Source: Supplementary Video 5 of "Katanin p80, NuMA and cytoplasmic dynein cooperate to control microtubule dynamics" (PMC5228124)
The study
The authors ask how p80, which is mutated in human microlissencephaly, acts on microtubules and on the motor protein dynein, using purified proteins, cultured cells, mouse embryonic brain and patient-derived stem cells.

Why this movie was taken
It is one of a set of cell-free gliding assays comparing dynein alone, dynein with normal p80 and dynein with each of four patient mutant forms of p80. Here the mutant is p.S535L, a single amino-acid change near the C-terminus. Porcine brain dynein is adsorbed to the glass floor of a flow chamber; taxol-stabilised microtubules labelled with the fluorescent dye TMR (white filaments) lie over it in buffer with 1 mM ATP at 37 °C. Recombinant p80 p.S535L (0.4 µM) was added to the chamber. Only microtubules are labelled; dynein and p80 are not visible. Single panel, fluorescence microscopy with a 100x oil objective. Scale bar 10 µm. The frame interval and total duration are not stated, and no clock is printed.

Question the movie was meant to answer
How do microtubules on a dynein-coated surface behave in the presence of p80 p.S535L?

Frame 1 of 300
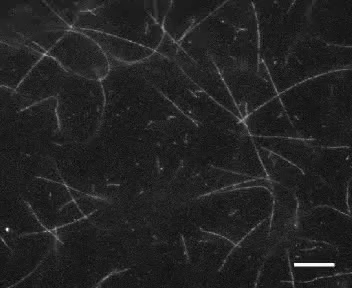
This cell-free system reduces dynein transport to a few parts: brain dynein fixed to glass, ATP as fuel, and taxol-stabilised microtubules as cargo. Dynein walks toward the microtubule minus end, so from gliding work in general, anchored motors should push each filament along with its plus end leading. Several dyneins share a long filament, so its speed and path report on the whole team: how fast the motors step, how firmly they hold, and whether some act as brakes. Taxol suppresses growth and shrinkage, and no katanin catalytic subunit (p60) is listed, so p80 S535L is being tested for an effect on the motor or its grip on the track rather than on severing. p80 could act on dynein, or bind microtubules and add drag or crosslinks; this movie alone may not separate these.

At the start, the microtubules form a sparse, crossing network without common orientation, from fragments of a micrometre or two to filaments over 10 µm long. Many lie in sharp focus, so they are probably held near the dynein layer, while fainter, blurred stretches are probably less tightly bound. Curved filaments could reflect motor pushing against a pinned point, or simply how they landed. One frame cannot show whether dynein is moving them.

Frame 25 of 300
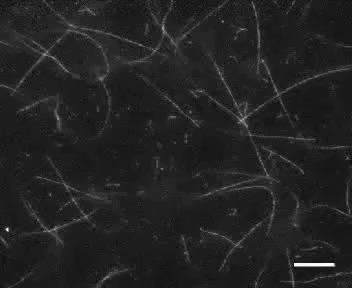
Dynein is holding these microtubules but not visibly carrying them along. Most filaments keep the same ends, crossings and bends across the interval, including the star-like crossing, the hooked filament below it and many short fragments, with no steady advance along their own axes. Attachment is uneven: the curved filament hanging below the loop swings sideways while its upper end stays put. Several faint free stretches blur, fade or come into focus, as when the upper end of one oblique filament appears while its lower end stays in place. These are probably thermal bending of unattached segments in and out of the focal plane, so their apparent length changes are not evidence of growth or severing.

The persistent bends therefore need not reflect active pushing. Possible reasons for the stalling include p80 S535L blocking dynein stepping, strengthening its grip or tethering filaments, or inactive motors on the glass. Without the frame interval or the dynein-alone control, slow gliding cannot be excluded, nor the cause assigned.

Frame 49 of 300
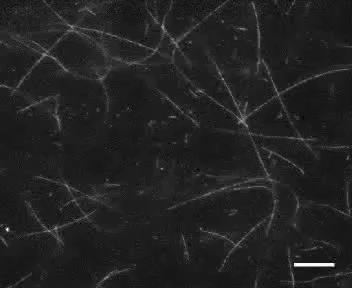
The microtubules remain held in place with no clear net gliding; what changes is which loosely held stretches lie in focus. Three filaments look roughly 7–13 µm longer: the upper filament of the arched pair, the star arm pointing toward the upper crossing, and the oblique filament crossing the star's long curved arm. In each, the anchored part stays put while only the far end extends, whereas gliding should carry the trailing end forward too. Other free ends fade over the same interval, including the hanging filament's tip and the upper end of one filament in the lower-left cluster.

Free stretches are probably moving thermally into and out of the focal plane. Most of these changes appear together late in the interval, so a focus shift or video-frame refresh may contribute, and their suddenness should not be read as motor speed. Taxol and the absence of listed free tubulin argue against growth. The star, hooked filament and short fragments keep their positions, which strengthens the case for stalled attachment without showing whether p80 S535L causes it.

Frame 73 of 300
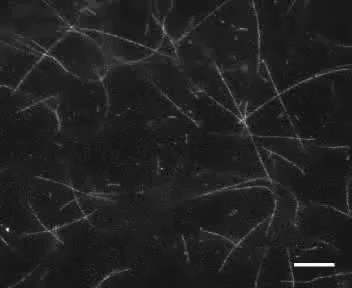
Dynein still holds the microtubules without visibly transporting them, and loose ends keep moving around fixed attachments. Two stretches that had come into view by the last note, the star arm toward the upper crossing and the far end of the oblique filament over the star's curved arm, have faded again while their anchored parts stay put. This reversal strengthens the case for thermal bending through the focal plane, since neither growth nor one-way motor stepping predicts it; several changes appear together late, so a focus shift or image refresh may add to them.

In the lower-left cluster, one filament's free end swings sideways while its other end holds, as expected if only part of its length is bound. The hooked filament below the star and the arched pair show no progressive buckling, so there is no sign of motors pushing against a pinned point. Whether ATP-cycling dynein is blocked, inactive or overpowered by p80 S535L tethers remains open.

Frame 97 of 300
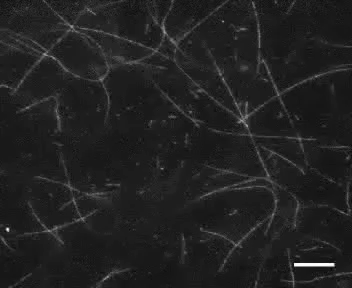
Dynein still grips the microtubules without visibly gliding them: the star, the hooked filament below it and the short fragments keep their places. The star arm is again visible all the way to the upper crossing, along much the same path as before it faded. The filament has therefore most likely stayed intact, which argues against severing. The filament running sideways just below the star looks about 10 µm longer at one end while its opposite end stays put, so it has not been transported.

Because these and other distant stretches sharpen together late in the interval, a shared focus change or video refresh now seems likelier than many separate bends, and my earlier use of the star arm's fading as evidence for thermal bending was too strong. Real mobility does remain: a short filament below the lower-left cluster pivots about its upper end, probably thermally around a single attachment. This again fits tethering without productive stepping, but does not show that p80 S535L causes it.

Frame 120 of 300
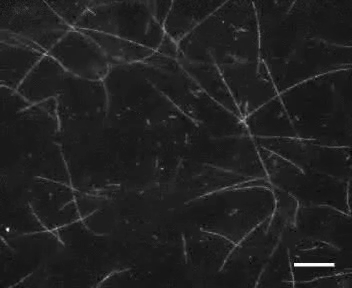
The microtubules are still held without visible gliding, but individual free stretches now move independently of one another. Just below the star, the filament running sideways swings its far free end from a slant to nearly level, then fades gradually, while its opposite end stays fixed. Meanwhile a free stretch beside the arched pair blurs and comes back along nearly its old path. Because one fades as the other returns, a shared focus change cannot explain both, so I leaned too far toward that explanation in the last note; separate thermal bending out of the focal plane probably accounts for these two.

Dynein stepping should advance a filament along its axis, not swing it and return it. The intact bound ends suggest that attachments, whether through dynein, p80 S535L or the glass, outlast these fluctuations. The longer-looking end of the arched pair appears only late, so it may still be a focus or video-refresh effect rather than transport.

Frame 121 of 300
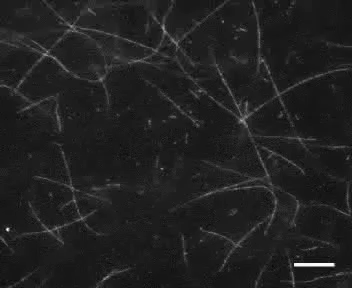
Dynein still holds the microtubules without carrying them: within this single frame step the star, the hooked filament below it and the short fragments keep their positions. Several filaments change apparent length at once, but in different ways. One arched filament shows about 4 µm more at its free end, and the oblique filament over the star's curved arm shows more beyond its lower end, while the faint far stretch of the sideways filament below the star disappears. Their bound portions do not shift along their axes, as dynein transport would require.

Such abrupt, field-wide changes most likely reflect a video refresh that updates positions free ends had already reached by thermal bending. They therefore give neither motor speed nor evidence of growth or severing. My last note's suggestion that the arched pair's longer end might be a focus effect now looks less likely than refresh. The stalled attachment persists, its cause still unassigned without the dynein-alone control.

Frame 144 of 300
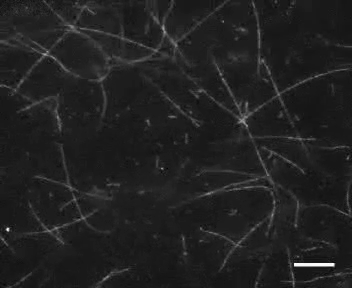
Dynein still holds the microtubules without visibly carrying them, while partly free filaments change posture around fixed attachments. The filament hanging below the loop bends back, and the free stretch above the arched pair swings from a slant to nearly level while keeping its attached end; thermal motion probably suffices for these pivots.

The long filament in the lower-left cluster is different. Its lower end comes into view as a hook a few micrometres in radius, then partly fades, while its upper end stays put. Microtubules are stiff, so thermal forces alone are unlikely to bend a straight one this tightly, and my earlier thermal-bending account is incomplete here. An already curved segment may have rotated into focus, or a few active dyneins or p80 S535L contacts may be deforming the end locally.

The filament's body does not advance, so any stepping is not producing net transport.

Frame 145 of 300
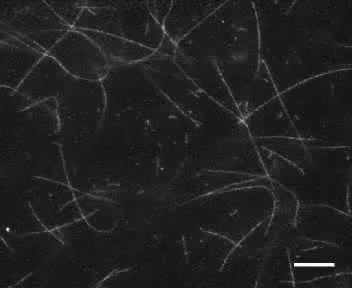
Dynein still holds the microtubules without visibly carrying them; in this single step the star, the hooked filament below it and the short fragments stay in place. The star arm now runs continuously to the upper crossing with a slight bend just before it, while a straighter faint stretch beside it almost disappears. Both stretches were visible together at frames 49 and 121, one curved and one straight, so two microtubules probably meet this crossing and the straight one's free end has left focus. The arm's bound end at the star does not advance, so it has been neither pulled along nor regrown.

In the lower-left cluster, the filament's hooked end is clearer and its tip curls further round. Its partial fading in my last note therefore probably did not reflect loss or release of that end. The curve may be built into the filament or held by local contacts, and this step cannot distinguish them.

This field-wide update comes 24 frames after the last, which supports a regular video refresh showing accumulated movement at once, so its abruptness says nothing about motor speed.

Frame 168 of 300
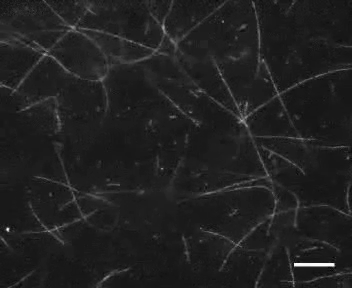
Dynein still holds most microtubules, but two now show a slow creep along their own length, too small to notice over any single interval. The pattern of brighter spots along the upper arched filament has moved about half a micrometre toward the junction with the star's long arm since the start, sliding past its hooked neighbour, which stays put. The spots on the star's upper-left arm have moved about 0.3 µm toward the hub. A few motors may be stepping against strong drag, though slow yielding of the attachments could look the same.

Elsewhere weakly bound stretches fluctuate near the glass. To the right of the arched pair, the gap between two curved filaments gradually fills, giving one continuous arc while their outer portions stay put. This is probably one long microtubule whose unbound middle has settled back into focus between two attached regions; two overlapping free ends are also possible, but growth or end-to-end joining is unlikely. The stretch above the arched pair and the hook in the lower-left cluster fade, while faint filaments come into view between them, so independent thermal movements through depth are likelier than a single focus shift. p80 S535L's role remains unassigned.

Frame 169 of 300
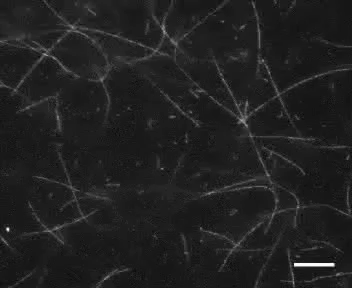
Dynein still holds the microtubules without visibly carrying them: across this single step the star, the hooked filament below it and the short fragments keep their places. Near the hook, a faint filament lying across the foot of the oblique microtubule now shows over about 14 µm, longer at both ends than before. Gliding would move both ends the same way, so this filament has more likely settled flatter into focus than been transported.

The bent filament beside the hook still reaches the lower end of the star's long arm, as it has since about frame 97, with its bend and tip in place. These may be one microtubule turning within a few micrometres, although a crossing is possible. Such a bend probably needs local contacts or built-in curvature, but its unchanged shape shows no ongoing motor pushing.

The curled end in the lower-left cluster has almost disappeared, so its curvature cannot be tested further here. This field-wide update again comes after 24 frames, supporting a periodic video refresh and leaving p80 S535L's role unresolved.

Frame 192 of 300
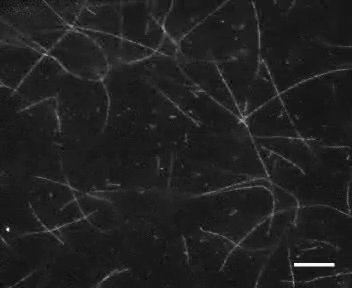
Dynein still holds most microtubules, while the upper arched filament keeps creeping along its length. Its spot pattern moves roughly another 0.3–0.5 µm toward the star's long arm, reaching about 1 µm since the start, while the spots on the hooked filament beside it hold. The lower tail of that hooked filament gradually swings by about 1 µm to hang straighter, its other end keeping its place. That tail is therefore less firmly fixed than I had described; thermal bending could move it, and weak local motor forces cannot be excluded.

In the lower-left cluster, the long filament bows more along its length and its curved lower end is faintly visible again, so its near-disappearance was probably movement out of focus rather than loss. Between this cluster and the hook, a faint free filament slowly turns from a slant to nearly upright.

One filament at the upper-left crossing shows about 6 µm more beyond that crossing while its opposite end stays put, as expected if a free stretch settled into focus, not if dynein transported it. Tethering with very slow creep of single filaments persists, and p80 S535L's role stays unassigned.

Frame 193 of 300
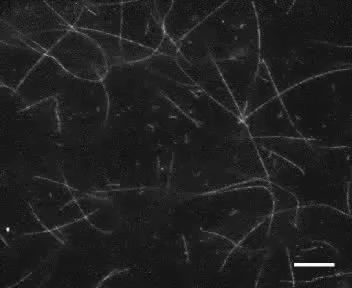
Dynein still holds the microtubules without visibly carrying them: the star, the hooked filament below it and the short fragments keep their places across this single step.

In the lower-left cluster, the long filament's lower end is clearly in focus again as an open curve, while the body above it does not advance. Its curvature has outlasted repeated fading, which fits a built-in bend or a lasting contact better than a brief pull by dynein; its exact shape while dim could not be followed. The filament's faint upper stretch weakens at the same time, as expected if its two loose ends move through depth independently.

The faint filament across the foot of the oblique microtubule loses much of its visible length again, so its longer appearance in frame 169 was not growth. The upright filament below the upper-left crossings instead sharpens in place.

These changes coincide with another 24-frame video refresh, so they give no motor speed. Tethering persists, with p80 S535L's contribution unresolved.

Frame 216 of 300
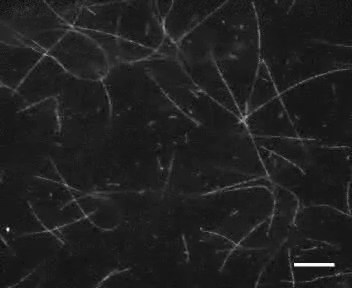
Dynein still holds most microtubules, while a long unbound stretch settles onto the star. The upright filament above the hub, which had ended several micrometres short of it, gradually shows about 7–8 µm more at its lower end until it reaches the short fragment at the hub. The spots along its upper part do not move, so it was not slid there; a free end coming down into focus is likelier, and growth is unlikely with taxol and no listed free tubulin.

The continuous arc noted in frame 168 gradually loses its middle again as the portions on either side stay put. This supports one microtubule held at two regions with a slack span between them, although two overlapping free ends remain possible. The separate oblique filament to the left of the star shows about 6 µm more at its upper end, its lower end fixed. These opposite, gradual changes fit independent thermal movement through depth better than transport or a shared focus change.

In the lower-left cluster, both ends of the long filament become visible together, and the lower one shows more of its curl. p80 S535L's contribution is still unassigned without the dynein-alone control.

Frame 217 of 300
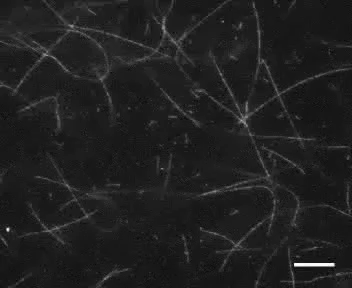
Dynein still holds the microtubules without visibly carrying them: the star, the hooked filament below it and the short fragments stay put as another 24-frame video refresh updates the loose ends. The separate oblique filament left of the star loses about 5 µm at its upper end while its lower end holds, reversing its recent gain, so neither growth nor transport explains that gain.

At the upper crossing, a straight stretch of about 6 µm again lies beside the fainter, curved star arm. The two have now been seen together more than once, which supports two microtubules overlapping there, each with its own loose stretch.

Right of the arched pair, the arc's middle stays out of view between the hook and the bent filament, while the stretch beyond still leads up to the bent filament. One microtubule with a slack middle and two separate loose ends therefore both remain possible. The curled end in the lower-left cluster dims again. Loose ends thus move reversibly around lasting attachments, with p80 S535L's role still unresolved.

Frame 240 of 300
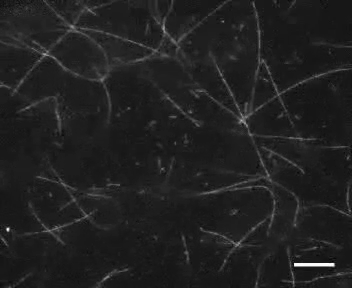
Dynein still holds most microtubules, but the free end that settled at the star is not fixed there. The lower end of the star's upright arm drifts sideways by about 1 µm, separating from a short fragment at the hub, while the arm's upper part stays put. That end was probably only crossing the hub, not bound there; thermal bending is enough to explain the shift, though a weak local motor pull is possible.

The star's upper-left arm and its long lower arm lie in one line, and the spots on both have crept about 0.3–0.4 µm in the same direction since the start. They are therefore probably one microtubule running through the hub, sliding very slowly. The upper arched filament has crept further, about 1.5 µm toward the long arm.

Elsewhere, the tip of the hanging filament below the loop swings back, and the lower end of the oblique filament over the star's curved arm fades from its tip with its upper end fixed. Right of the arched pair, the arc's middle has not returned. Firm tethering thus leaves a few filaments a little slow axial movement; p80 S535L's role remains unassigned.

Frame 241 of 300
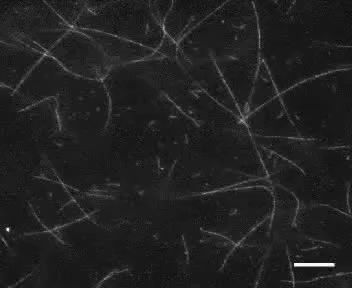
Dynein still holds the microtubules without visibly carrying them: the star hub, the hooked filament below it and most short fragments keep their places while loose stretches change around them. The lower end of the star's upright arm lies back against the short fragment at the hub, reversing the sideways drift in my last note. This return fits thermal bending of an unbound end better than a lasting motor pull.

The hanging filament below the loop now shows about 2 µm more at its tip, which curves back, while its upper end stays attached. Beside it, the loop's descending side dims near the junction, and the separate oblique filament left of the star loses its faint upper extension with its lower end fixed. These opposite changes fit free stretches moving independently through depth, not transport or growth.

The curl in the lower-left cluster dims again, so its shape cannot be tested. Another 24-frame video refresh makes the step look abrupt; p80 S535L's role stays unassigned.

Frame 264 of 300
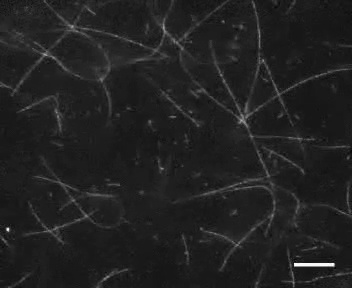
Dynein still holds most microtubules, and several loosely held stretches settle gradually into focus. In the lower-left cluster, the long filament's curl fills in over the interval and now sweeps round, faintly, almost to the tip of the sideways filament above it. My earlier "curled end" may therefore be the bend of one microtubule looping back across itself, although two overlapping filaments remain possible. A loop held at both limbs would keep its curvature without ongoing motor pulling, but how it formed is not visible.

The loop at the upper left also regains its descending side, and the star arm becomes continuous along a curve to the upper crossing. The star's upper-left arm shows about 3 µm more at its tip, yet the spots along it creep the other way, toward the hub, by no more than 0.2 µm. The tip's gain is therefore a free end coming into focus, not gliding or growth, and the filament's real axial movement is much slower and opposite in direction. Patchy tethering persists; p80 S535L's role is unassigned.

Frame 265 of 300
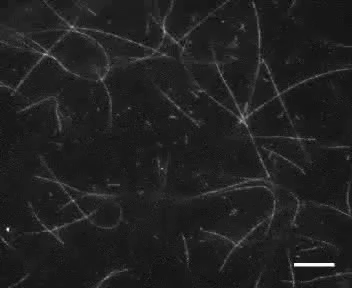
Dynein still holds the microtubules without visibly carrying them: the star hub, the hooked filament below it and the short fragments keep their places while loose ends reset at another 24-frame video refresh.

In the lower-left cluster, the long filament's lower end is now a clear, nearly closed curl about 3–4 µm in radius, and its far limb seems to turn inward just short of the sideways filament's tip. A separate curled end therefore looks more likely than the looped-back single microtubule I proposed in the last note. The filament's body has not advanced, so a built-in bend or lasting contacts remain better explanations than ongoing motor pulling.

The star's upper-left arm loses the tip it had just gained, and the arm to the upper crossing thins in its middle, while the oblique filament over the curved arm shows more beyond its lower end. These opposite changes around fixed attachments fit free stretches moving through depth, not gliding or growth. p80 S535L's role stays unassigned.

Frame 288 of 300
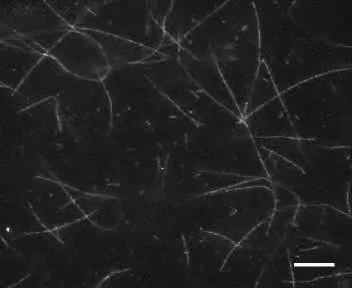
Dynein still holds most microtubules, while loose stretches settle and lift around attachments that have lasted almost the whole movie. At the upper crossing, the star arm fills in along its curve while the straight stretch of about 6 µm sharpens beside it. Both emerge together, well after the last refresh, as expected for two separate microtubules overlapping there.

Above the arched pair, a free stretch reappears nearly level, close to where it lay in frame 144. The separate oblique filament left of the star regains about 4 µm at its upper end with its lower end fixed. Over the same interval, the lower-left curl and the lower end of the oblique filament over the star's curved arm fade. Such repeated, opposite changes fit thermal movement through depth, not gliding, growth or severing.

The slow creep of the upper arched filament has nearly stopped since about frame 240, so its motion is uneven as well as slow. Inhibition is strong but, for a few filaments, not absolute; assigning it to p80 S535L requires the dynein-alone and normal-p80 movies.

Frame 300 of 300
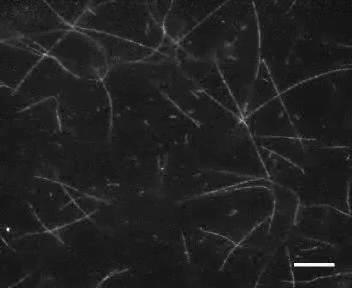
Dynein ends the movie much as it began, holding most microtubules in place: the star hub, the hooked filament below it and the short fragments have not moved. Loose stretches are still mobile. The separate oblique filament left of the star loses about 5 µm at its upper end with its lower end fixed, while the hanging filament below the loop shows about 2 µm more at its tip. These opposite changes fit free ends moving through depth; the abrupt part coincides with the next 24-frame refresh. The lower half of the star's upright arm fades while its upper part holds, supporting my reading that it is not firmly bound at the hub.

The lower-left curl has disappeared, and the sideways filament's nearby tip sags slightly, probably by thermal bending.

Across the movie, attachment is patchy and lasting, with no clear severing and almost no gliding: the upper arched filament has slid about 1–2 µm along its axis and the filament through the star about 0.5–0.7 µm, while most others moved too little to measure. p80 S535L may block stepping or tether microtubules, but poorly active dynein could look the same; the dynein-alone and normal-p80 movies are needed to tell.

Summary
Dynein fixed to glass uses ATP to step along microtubules and, in gliding assays generally, pushes them lengthwise. Here, with p80 S535L present, dynein and whatever else binds the microtubules held nearly all of them in place from frame 1 to frame 300; no clock is given, so I use frame numbers. The star hub, the hooked filament below it, the main crossings and most short fragments kept their places, and the spot patterns on most filaments shifted by 0.2 µm or less. Two filaments were exceptions: the upper arched filament crept about 1–2 µm along its axis, mostly between frames 110 and 240, and the one through the star about 0.5–0.7 µm.

Other movement was confined to loosely held stretches. Free ends swung around fixed attachments, and segments several micrometres long faded and returned, most likely by thermal bending through the focal plane. Examples are the sideways filament below the star (frame 120), the filament across the foot of the oblique microtubule (frames 169–193) and the upright filament's lower stretch, which reached the hub by frame 216 and faded by frame 300. Jumps every 24 frames from frame 25 are video refreshes, so they say nothing about motor speed. I saw no clear growth or severing.

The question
In the presence of p80 S535L, microtubules on the dynein surface stay bound and almost stop gliding; their free parts fluctuate and a few creep. Frames 1, 120, 169, 240 and 300 show this best. In the companion movie with dynein alone, some filaments are also static, but clear gliders advance about 0.1–0.25 µm per frame, against less than 0.01 µm per frame here. With normal p80, the filaments examined are held firmly, with little free-end motion and no creep beyond a small field drift. With p80 G33W, gliding continues. Together these support S535L inhibiting transport, as normal p80 does, though perhaps less firmly. Each comparison is one field, and frame intervals are not stated. The movies do not show whether S535L blocks stepping or tethers microtubules.

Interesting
First, the creep is uneven: the upper arched filament slides past its hooked neighbour, which does not move. A few active dyneins may be pulling against many static contacts, or attachments may be yielding slowly. I am fairly confident of the movement, not the cause. A p80 S535L dose series, and the same field without ATP, would test it.

Second, some bends persist, notably the hook below the star and the lower-left curl, about 3–4 µm in radius (frame 265). Filaments curl while gliding in the dynein-alone movie, so these bends could be left from gliding before p80 acted; built-in curvature is also possible. Confidence is moderate for the hook's persistence, low for the repeatedly fading curl. Filming while p80 is added would distinguish these.

Third, several filaments share lasting junctions, such as the star hub. p80 might crosslink microtubules there, but one filament slides through the hub and the upright arm's end moves at it (frames 240–241), so chance overlap is at least as likely. S535 lies in the C-terminal region of p80 that binds the catalytic p60 subunit (PMC5668312), yet p60 is not listed here. Mixing microtubules with p80 without dynein would test crosslinking.

